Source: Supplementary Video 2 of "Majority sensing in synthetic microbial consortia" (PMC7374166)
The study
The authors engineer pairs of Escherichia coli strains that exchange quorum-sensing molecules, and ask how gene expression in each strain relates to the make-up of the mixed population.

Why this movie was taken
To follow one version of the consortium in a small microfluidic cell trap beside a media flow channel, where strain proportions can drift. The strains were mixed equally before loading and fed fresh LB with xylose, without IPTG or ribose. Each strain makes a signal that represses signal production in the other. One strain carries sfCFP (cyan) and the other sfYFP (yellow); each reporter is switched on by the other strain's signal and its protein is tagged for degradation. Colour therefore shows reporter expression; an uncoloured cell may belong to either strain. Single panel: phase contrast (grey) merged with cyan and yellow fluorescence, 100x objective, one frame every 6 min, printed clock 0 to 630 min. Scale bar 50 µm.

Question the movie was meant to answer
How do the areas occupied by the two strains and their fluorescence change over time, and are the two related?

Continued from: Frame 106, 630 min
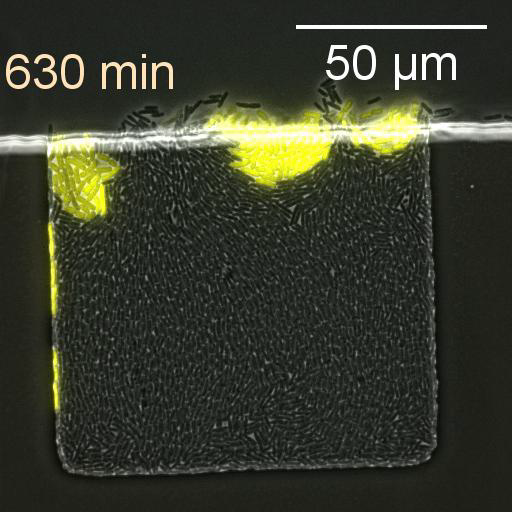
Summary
Two *E. coli* strains repress each other's signal production, and each strain's signal lights the other's reporter. Growth pushes cells out of the trap's open mouth, so lineages at the closed end replace those ahead of them. At 0 min the sfCFP strain, probably a quarter to a third of the area, is lit while the majority is unlit. Over the first 132 min sfCFP dims throughout the column, including at the closed end, at a similar share, and a very faint sfYFP signal comes and goes. From about 150 min the sfCFP strain creeps along the closed end. It passes half the trap at very roughly 260–280 min and reaches about three-quarters by 384 min, going mostly dark as sfYFP rises clearly from about 342 min. The sfYFP strain loses most of its closed-end foothold by 462 min and its column shrinks until about 540 min, but a single file of its cells grows out of the corner along the wall. At 630 min bright sfYFP remnants survive near the mouth and along one wall, and the dark sfCFP strain probably fills over 90% of the trap.

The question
The areas and fluorescence change together: the minority strain's reporter is on and the majority's is off, and this reverses as the majority changes. Frames at 0, 414, 504 and 630 min show it best. Expansion precedes clear sfYFP expression, and sfYFP strengthens as its strain shrinks, which fits proportion setting the collective signal dose. The answer is clear for association in this trap, but only partial for cause. sfCFP in closed-end cells had fallen by about 60% by 132 min without an obvious change in share, so relaxation from the pre-loading state probably contributes. In two companion movies of the same design sfCFP starts on over more than half the trap and also fades, so the first frame alone is weak evidence for minority control; the minority sfYFP strain lights up in both. In a companion movie of the opposite design sfCFP stays bright while its strain dominates, which argues against bleaching as the general cause. Dark cells must be assigned to a strain by continuity.

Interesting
1. sfCFP persists longest in cells bordering or enclosed by the partner strain (about 216–438 min), falling by half within roughly 10 µm of the border at 240–300 min. Signal supply may be local. Moderately sure; lineage differences could contribute. A companion trap shows a similar bright border. Test with varied trap sizes or flow rates, constitutive strain markers and a diffusion model.

2. At 414–462 min pocket cells express sfYFP while sfCFP cells inside or beneath them stay lit. Flow near the mouth may hold the toggle partly flipped, with both signals made. Fairly sure of the coexistence, less of the cause. Test by changing flow, or with reporters on the signal-synthase promoters.

3. A single file of sfYFP cells, left in the corner at about 462 min, climbs the wall from then on, outlasts its column and, from about 552 min, feeds the corner group, which enlarges by 618 min. Walls may shelter minority lineages and delay strain loss; a similar wall file appears in a companion trap. Fairly sure of the growth and recruitment; long-term rescue is doubtful because the file leaves the corner after about 580 min. Test with lineage tracking in traps with differently shaped walls or corners.

